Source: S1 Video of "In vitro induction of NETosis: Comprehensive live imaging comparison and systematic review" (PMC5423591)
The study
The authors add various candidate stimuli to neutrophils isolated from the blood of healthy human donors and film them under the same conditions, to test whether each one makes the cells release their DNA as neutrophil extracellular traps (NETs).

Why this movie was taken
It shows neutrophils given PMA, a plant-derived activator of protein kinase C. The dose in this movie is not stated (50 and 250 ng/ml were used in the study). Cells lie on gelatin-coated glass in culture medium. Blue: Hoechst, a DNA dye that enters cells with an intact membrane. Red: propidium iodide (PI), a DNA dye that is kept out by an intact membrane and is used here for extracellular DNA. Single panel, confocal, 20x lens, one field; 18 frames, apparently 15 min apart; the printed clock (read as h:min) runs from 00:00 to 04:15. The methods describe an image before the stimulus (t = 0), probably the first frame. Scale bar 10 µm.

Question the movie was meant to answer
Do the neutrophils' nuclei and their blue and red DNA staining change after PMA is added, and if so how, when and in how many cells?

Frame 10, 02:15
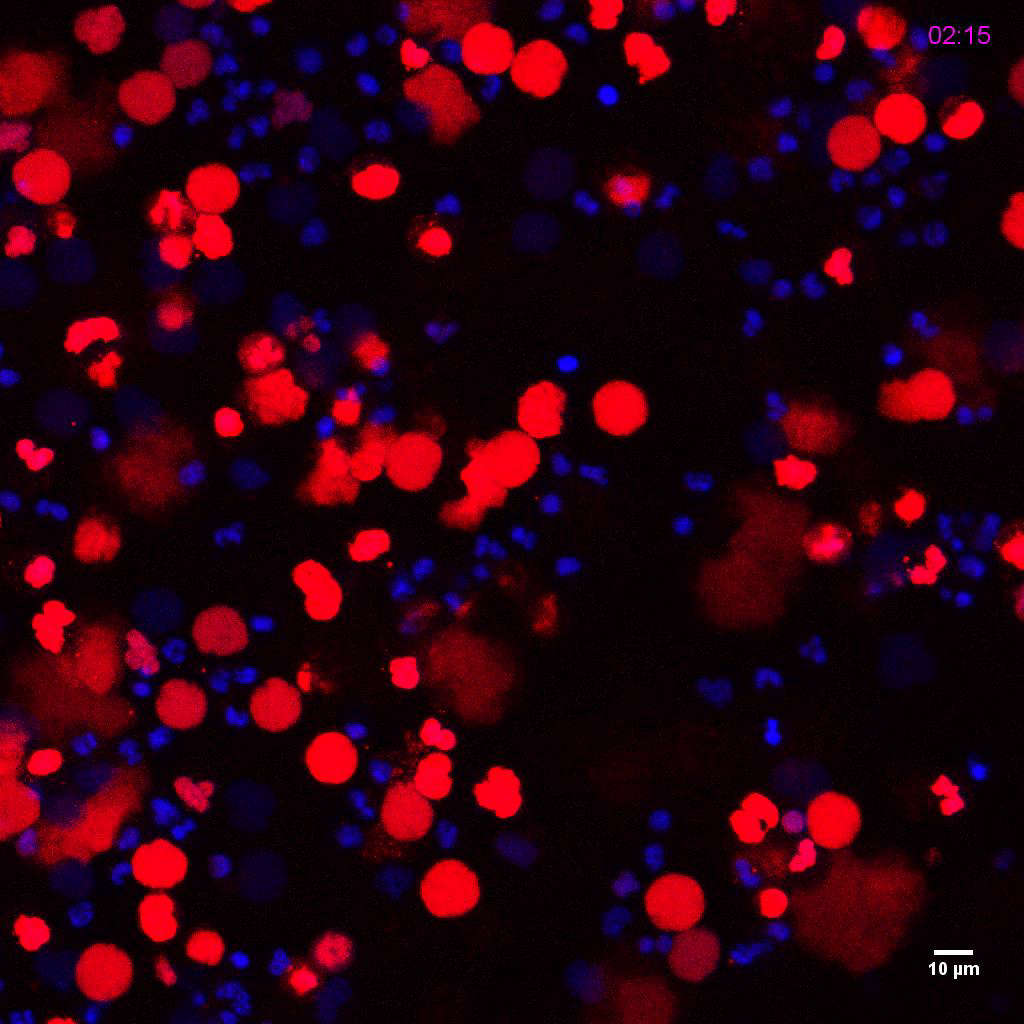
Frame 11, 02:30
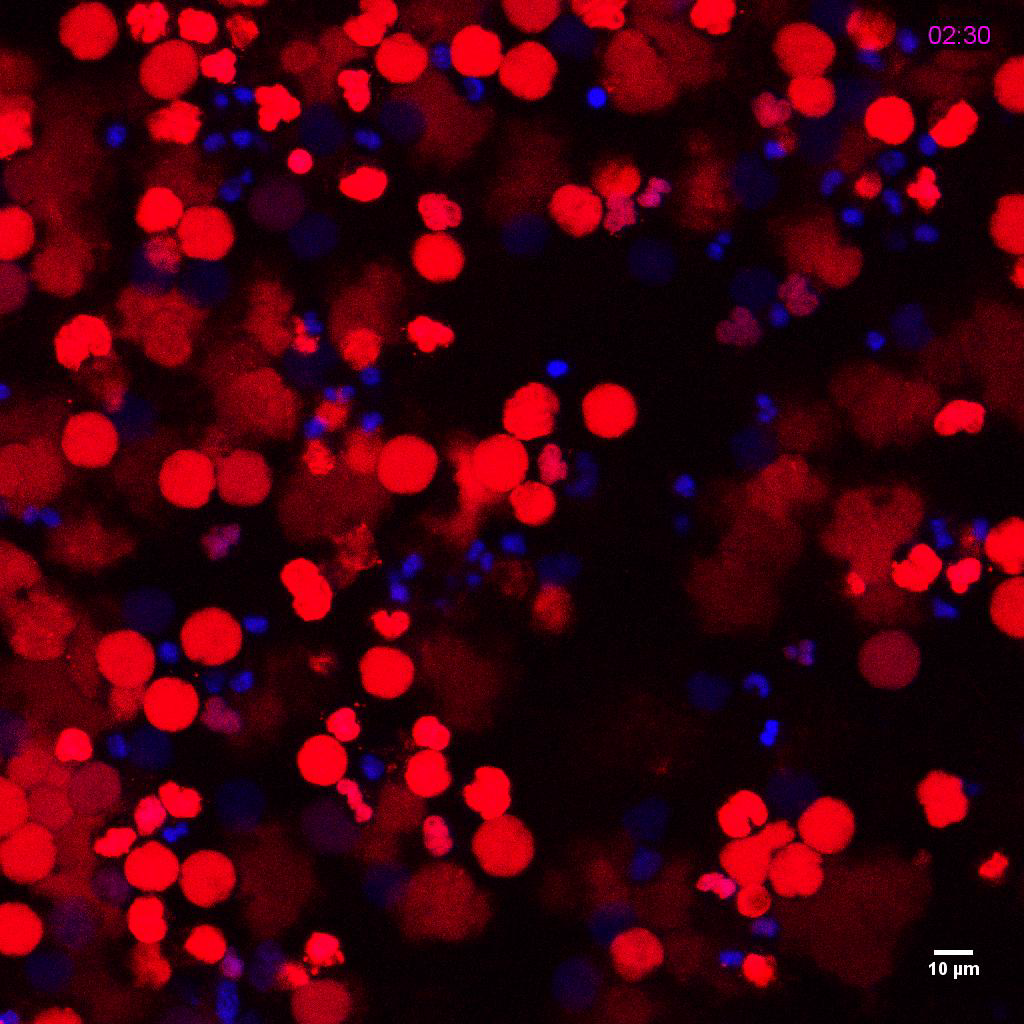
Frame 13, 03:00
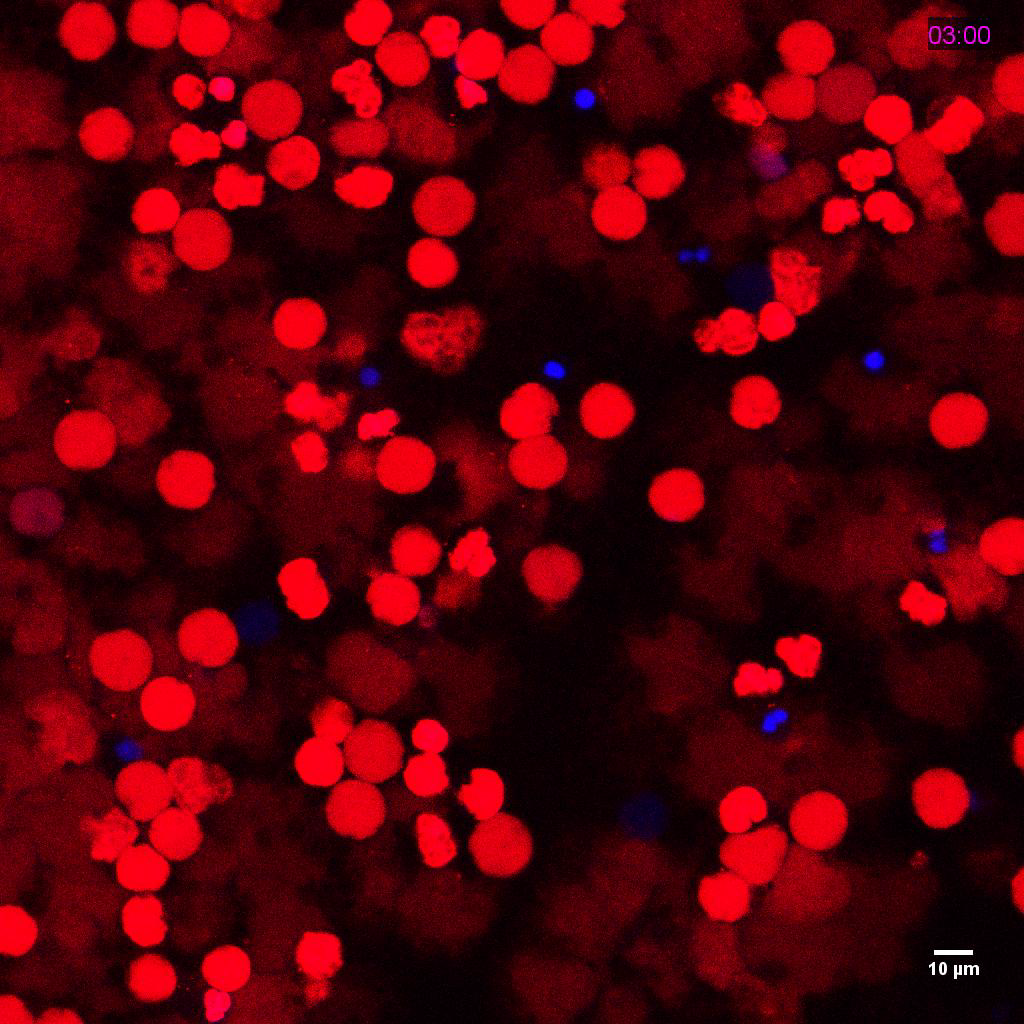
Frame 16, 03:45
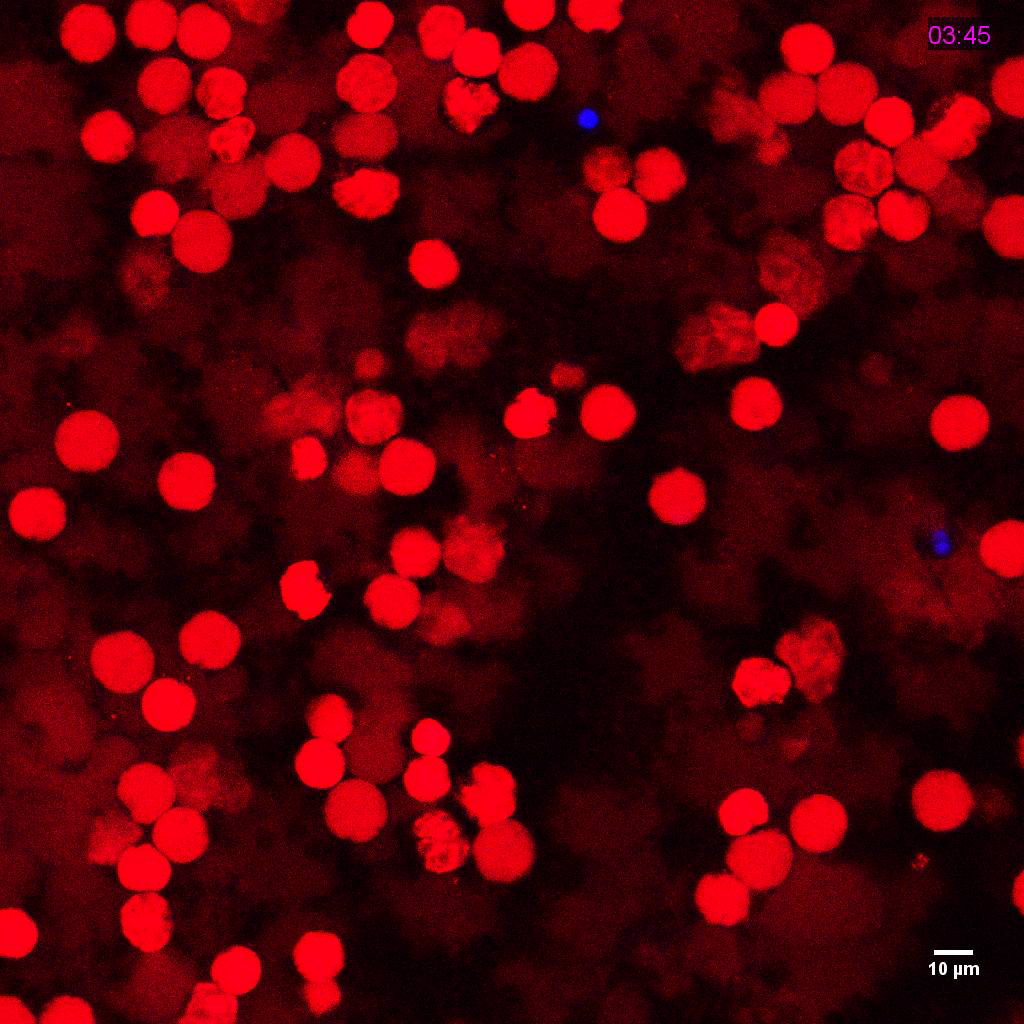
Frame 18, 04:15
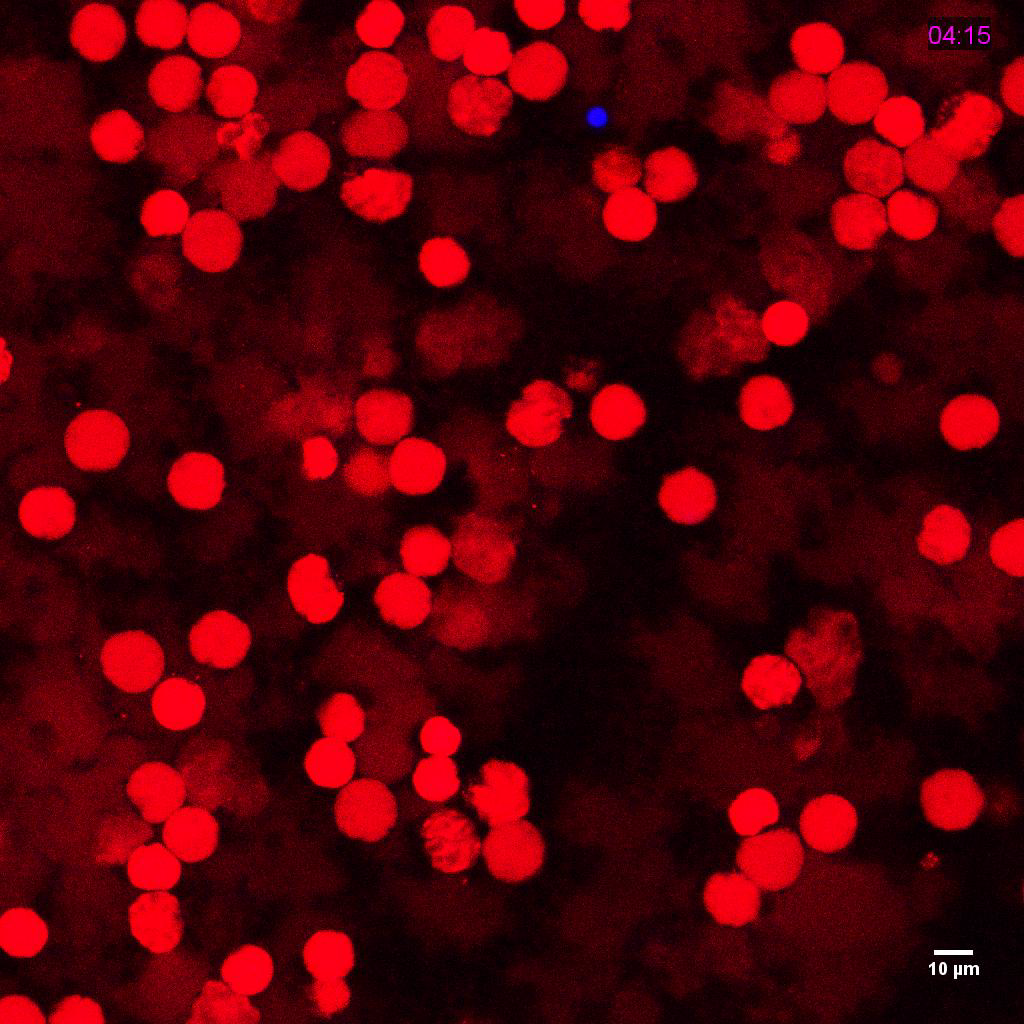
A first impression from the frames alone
Bright PI-filled discs are metastable and can burst abruptly after a long pause. Frames: one nucleus is compact and PI-negative at 02:30, a mottled PI-positive disc at 02:45, smooth from 03:00 to 03:30 with little size change, then a faint cloud at 03:45. A second appears PI-positive and compact at 02:15, a bright disc at 02:30 and 02:45, and a broad faint cloud at 03:00. Touching neighbours hardly move when the first one goes. Inference: after the plasma membrane leaks, something still holds the chromatin (envelope, lamina, cortex or a crosslinked chromatin shell) and can fail suddenly. The two fates may therefore differ in the waiting time to a second rupture rather than being separate programmes.

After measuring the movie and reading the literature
Some leaky neutrophil discs burst after a pause
In one film of PMA-treated neutrophils, 12 of 91 tracked bright bodies of dye-stained DNA collapsed into a faint patch or cloud between two frames, 9 of them after a pause at steady size, while at least 55 were still there near the end.

Propidium iodide (PI) marks DNA once the membrane leaks. The question was whether leaky chromatin can wait as a disc and then burst.

Two tests come first. There is no z-stack and no membrane or lamin label, so the container and its rupture are inferred. And the idea that discs become safer with age failed when ages were compared within the same frame (p = 0.40).

What is seen is solid. The first named nucleus is PI-negative in frame 11, mottled in 12, a smooth disc of 2441-2487 px in frames 13-15, and a dim patch in 16, with five neighbours moving less than 3 px. The second behaves alike. Across the field, 12 of 91 tracked objects bright for two or more frames were lost abruptly; 55 were still detected in frame 17 and 24 could not be followed. All 12 leave a faint patch or cloud. Nine were compact when first bright, and nine held their size before loss; three were still growing.

Release fits better than floating away: in eight of ten measured cases, signal rises over 4,000-8,500 px around the old outline, partly from growing neighbours, and clouds stay put. A cell that floats in this film moves and blurs instead. Two late cases, with weak halos, could be lift-off.

The wider claim, that lasting and dispersed discs differ only in waiting time, is weak. Losses are 12/237 disc-intervals in frames 9-15 and 0/108 in frames 16-17 (p = 0.021), but compared with frame 15 alone the drop is not significant. Four losses share one interval, and the dish was moved between fields, so a jolt may contribute. Two populations, a shared clock effect and a rare later rupture all remain open.

In the ionomycin film only one clear burst was seen among 138 tracked discs. With one film of each, a difference between the stimuli is not established.

The source paper describes extrusion, counts PI-positive cells (Figs 2 and 5, Table 3) and reports porosity before slow leakage with ionomycin, but I found no paused PMA discs described. Permeabilisation before rupture is an accepted order (PMC10285529), and swelling, plateau and rupture are established (PMC6138659). What remains is a per-cell pause of about 15-75 min, with a count, in one field.

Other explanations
1. Lift-off or floating out of plane: about 15% for the group, higher for single cases. For: one plane; discs at (443,205) and (536,460) gain little signal around them (3,778 and 1,870 px); some, including disc 1, leave a dim patch of the old outline. Against: a real floater near (605,172) moves and blurs differently; most clouds are lopsided, larger than the disc and fixed.
2. Bleaching, focus or display change: under 2%; neighbours keep size and position.
3. Jolt or shear from the dish being moved between fields (Methods): about 20% as a contributor. Four of 12 losses share the interval frame 14-15, three of them in the upper left. Untested.
4. Two populations, weak discs that fail and stable ones: about 50%. Fits the 55 survivors; not separable from a shared change with clock time, such as the end of the wave of PI entry.
5. Serum nuclease (10% FCS): about 5%. Outward halo and intact neighbours speak against it; untested.

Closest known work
PMC10285529 (Trapalyzer 2023; passages read) is nearest: plasma membrane permeability rises gradually, then the membrane ruptures and releases DNA; permeabilised cells are a counted stage. Same order; fixed time points with E. coli, so no single-cell delay.
PMC6138659 (2018; passages read): after PMA, chromatin fills the cell at about 82 min, and the membrane ruptures with NET release at about 116 min. Same plateau then rupture; there the pause precedes membrane rupture, here PI is already in. They find larger cells rupture later; here discs lost were slightly larger (weak).
PMC13012954 (2026; passages read): dye enters before extracellular DNA release; intermediate not scored separately.
PMC10418979 (2023; passages read): 'shoot' and 'cloud' forms of release, fixed samples.
PMC7502743 (read): ordered events; not all stimulated cells complete NETosis. Thiam 2020 (PMC7132277) and review PMC8499668 could not be opened, and may contain the single-cell delay.
Left as new: the per-cell pause in PMA (about 15-75 min) with a count of discs that do and do not burst.

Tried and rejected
Against my first reading: pooled loss falls with age (10/180 at 2-4 frames, 2/170 later, p = 0.036), but when ages are compared within the same frame the effect vanishes (mean age at loss 3.42 against 3.57 expected, p = 0.40). I therefore dropped the claim that discs become stable as they age.
Also against: the fall in late losses is p = 0.064 without frame 14 for discs bright 3 or more frames, and not significant when frames 16-17 are compared only with frame 15 or with 13 and 15 (p = 0.24-0.45). Three of 12 were still growing at loss. Two of 10 have weak halos. Size and intensity are weak predictors (p about 0.035, n = 4 in frame 14; intensity p = 0.13 in the wider set).
Rejected: global focus or brightness change. The first tracker missed disc 1 and was replaced. The 30 first-frame losses were not used.

